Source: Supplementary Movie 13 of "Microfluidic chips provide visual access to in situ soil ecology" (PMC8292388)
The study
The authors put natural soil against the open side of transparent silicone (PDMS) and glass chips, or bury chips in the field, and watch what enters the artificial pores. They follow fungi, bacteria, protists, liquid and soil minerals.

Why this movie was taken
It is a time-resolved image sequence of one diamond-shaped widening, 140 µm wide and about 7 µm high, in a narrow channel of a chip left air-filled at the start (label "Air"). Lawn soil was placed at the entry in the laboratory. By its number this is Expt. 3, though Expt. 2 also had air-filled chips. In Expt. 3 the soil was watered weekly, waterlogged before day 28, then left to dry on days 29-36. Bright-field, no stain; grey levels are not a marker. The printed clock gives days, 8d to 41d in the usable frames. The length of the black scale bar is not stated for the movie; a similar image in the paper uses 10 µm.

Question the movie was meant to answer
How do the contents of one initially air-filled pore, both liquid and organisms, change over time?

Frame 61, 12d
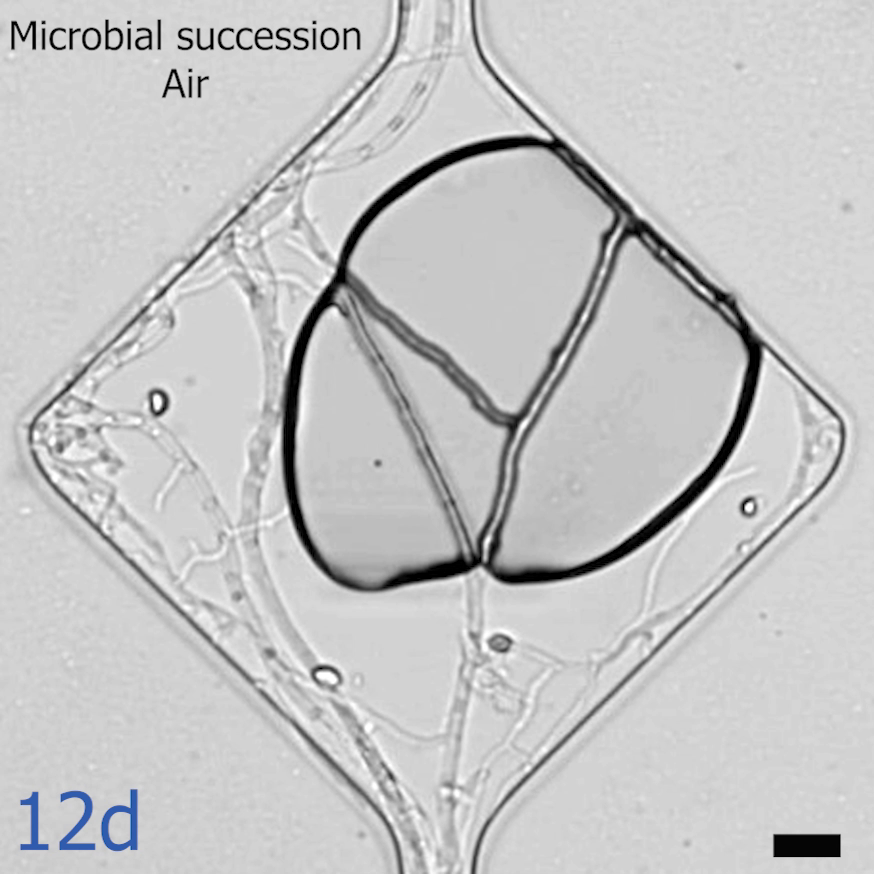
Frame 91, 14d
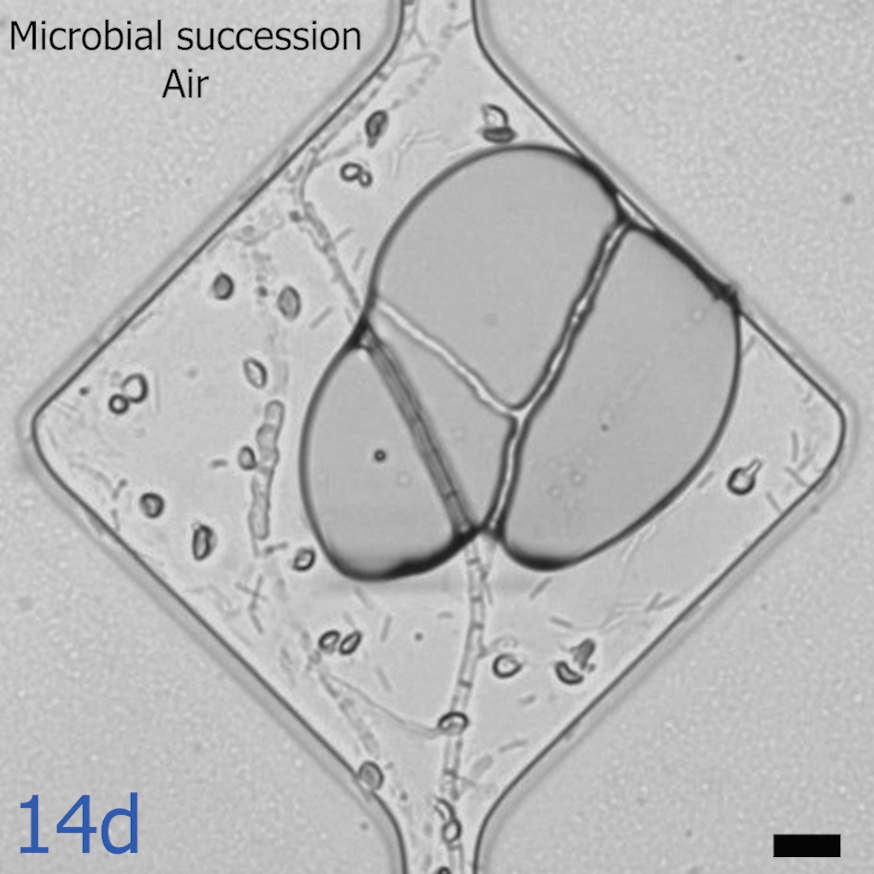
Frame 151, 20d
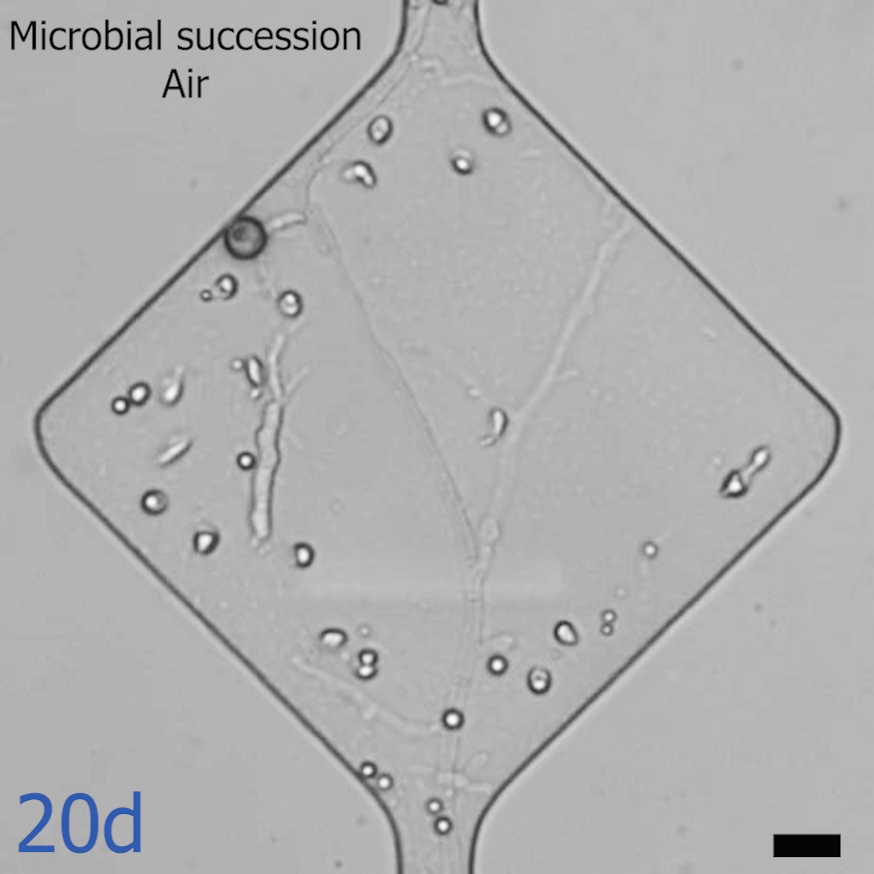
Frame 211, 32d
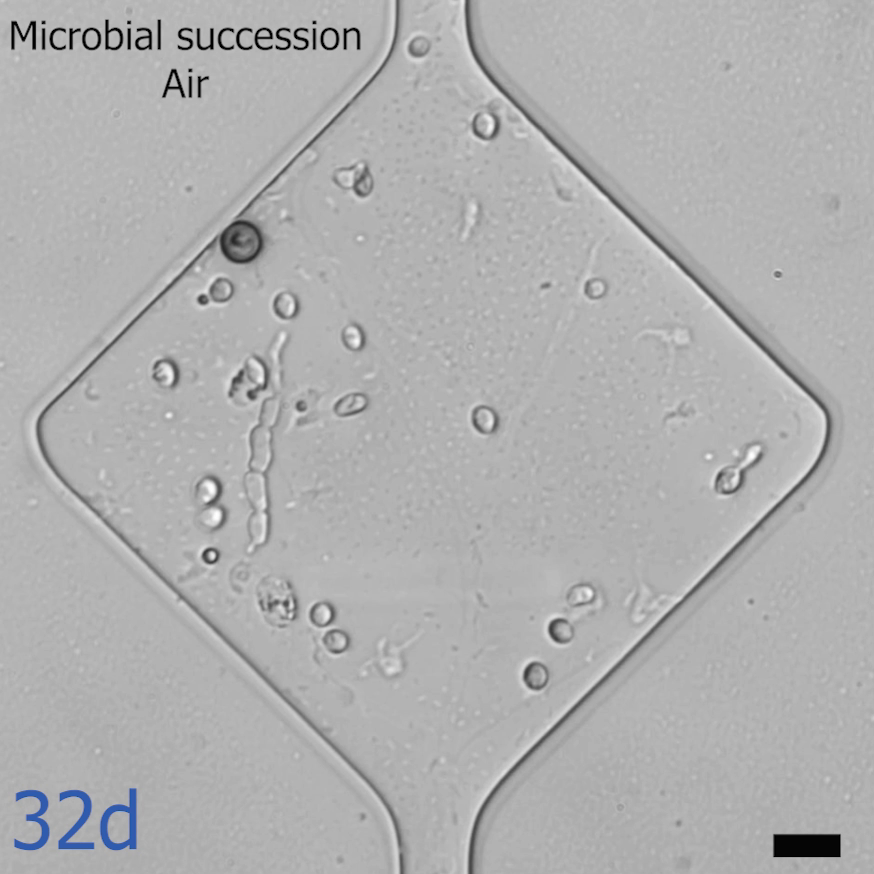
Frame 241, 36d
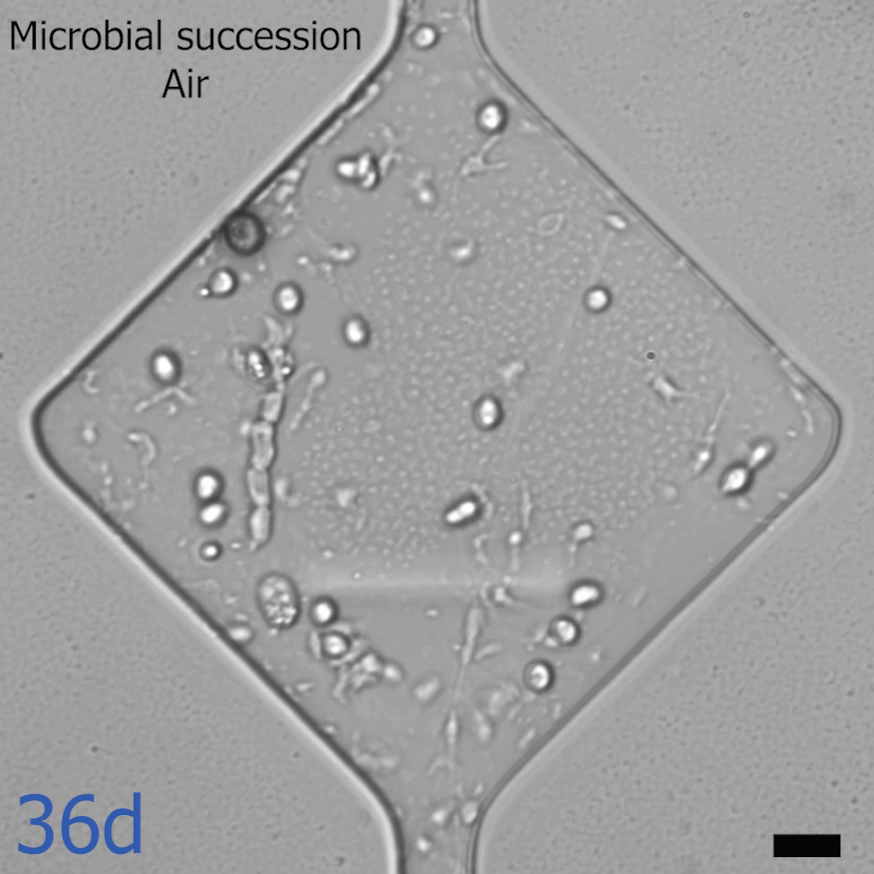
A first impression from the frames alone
A dark terminal sphere forms in the same two days that its parent hypha loses contrast: possible export of cytoplasm into a resting spore. Seen: at day 18 the septate hypha is sharply outlined and a pale oval sits near the tip of its short side branch. At day 20 a dark sphere of about 7-8 µm occupies that spot and the long hypha is only a thin outline. The sphere keeps its place through day 36. Inference: the mycelium may have moved its contents into a survival structure as the pore flooded, rather than simply being digested. By rough volume, a 7.5 µm sphere (about 220 µm³) holds the contents of about 30 µm of a 3 µm wide hypha, so the available hypha is long enough. In a chamber about 7 µm high, the sphere could touch floor and ceiling, which would explain why it stays put. Focus also changed, and a cyst lodged against the branch is possible.

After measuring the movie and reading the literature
A dark spore-like sphere replaces a hyphal tip
In one pore, between two photos two days apart, a dark, lasting, possibly spore-like sphere appears where a fungal side branch ended; the main thread pales in the same interval, but focus also changed, and nothing shows that its contents moved into the sphere.

The tests that would decide this claim (continuity of branch and sphere, stains, germination, z-stacks, images between the two days) cannot be run on this movie. It is ten still photographs, so the claim rests on one sphere in one pore over one interval, day 18 to day 20.

The sphere is real. On day 14 a faint oval sits at the end of a short side branch; on day 18 it is clearer; on day 20 a dark sphere occupies the same place, touching the pore wall, with a bright stub pointing toward the main hypha. From day 20 to day 36 its radius hardly changes, and its centre stays dark at four focus settings, whereas two nearby cysts turn bright-centred. Constant size rules out a shrinking gas bubble. A thick or pigmented wall is an inference.

The second half is weaker. The main hypha loses about 70% of its contrast between days 18 and 20, while a chain of swollen cells and a pale strand in the same images do not fade. That speaks against a focus effect alone. But focus did change: a fixed bar in the chip turns from darker to brighter than its surroundings, and cysts invert. The lower hypha already had two dark walls and a lighter lumen on days 12, 14 and 18, so no full hypha is seen emptying as the sphere appears. By day 28 the middle stretch is invisible, so real loss of contents between days 18 and 28 is likely but not timed. Its walls reappear when the pore drains. The deliberate waterlogging came later than day 20 in the series, before day 28.

The coincidence repeats in 0 of 5 other movies. One sibling pore with hyphae has a partly similar sphere beside a wall hypha. Its apparent growth is close to the measuring error, and its centre brightens with focus like a cyst, which weakens it as support. Three diamond movies without hyphae show none.

The leading reading is a fungal resting cell formed in place, only narrowly ahead of a lodged cyst. Export of the parent's contents is untested and unsupported: the hypha is nearer 1.5-2.3 µm wide than 3 µm, so a quarter to nearly all of it in the pore would be needed (arithmetic).

Supplementary Fig. 4b prints these images with the sphere unlabelled; keyword searches found no mention of resting spores. Chlamydospores inside soil chips are already reported, and terminal ones form within about a day in culture. What is left is one unidentified example.

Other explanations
1. Protist cyst or spore lodged at the branch: 38%. For: many cysts arrive and shift in the pore, the sphere touches the wall, the stub vanishes by 28 d, and the similar sphere in the sibling brightens like a cyst. Against: it is larger and darker than the two cysts measured and sits on the earlier oval. 
2. Fungus-feeding amoeba (vampyrellid type) that emptied the hypha and encysted: 7%. For: soil isolates feeding on hyphae and forming digestive cysts are described, and it would link both changes. Against: no amoeba or perforation seen, and the lumen already looked clear at 12-18 d. 
3. Gas bubble, droplet or mineral grain: 5%. Against a bubble: constant radius for 16 days and internal structure at 20 and 32 d. 
4. Export of cytoplasm from the main hypha (first reader): 8%, inside the 50% for a resting cell. Volume does not exclude it but is less generous than claimed: wall spacing is about 9-10 px (1.5 µm) and outer width about 15 px (2.3 µm), not 3 µm. A sphere of radius 18.5-22.5 px needs about 150-270 px of hypha at outer width or about 340-610 px at lumen width; about 660 px lies in the pore (arithmetic). 
5. Fading wholly due to focus, with no change in the hypha: 30% for 18-20 d. It does not explain the sphere.

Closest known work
Nearest: PMC8163874 (opened), soil chips with known basidiomycetes; L. gentianeus forms chlamydospores inside the chip (Fig. 8a, legend read, image not viewed). Same: resting spores made by hyphae in such chips. Differs: pure cultures, named fungus. Left as new: only one unlabelled, unidentified sphere in a natural-soil pore.
PMC13599505 (opened): Trichoderma guizhouense terminal chlamydospores; tips expand after 36 h, mature by 60 h. Same: terminal sphere within about a day. Differs: liquid culture.
PMC13343232 (opened): Volvariella chlamydospores differentiate along lateral branches with condensed contents. Same: side branch. Differs: pure culture.
PMC3280292 (opened): vampyrellid amoebae, digestive cysts, soil isolates feeding on spores and hyphae; relevant to rival 2.
PMC10433826 (abstract only): soil bacteria induce chlamydospores; a lead only.
PMC8292388: source, read by keyword.

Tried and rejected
Treating the contrast fall as emptying: confounded by the sign change of the fixed bar and cysts, and by the lighter lumen on earlier days. Gas bubble: rejected by constant radius. Automatic wall-edge registration between days was too noisy to use; position was judged from two neighbouring cysts, which agree to about 1-3 px between 18 and 20 d. The side-branch contrast strip was contaminated by the sphere, and the upper-hypha strip at 28 and 36 d by cysts and debris; neither is used. The sibling sphere fit failed at 14 d. Listed captions and file contents do not all match (MOESM14 is labelled Water, MOESM19 shows an air-barrier scene); siblings were identified by printed labels and Supplementary Fig. 4.

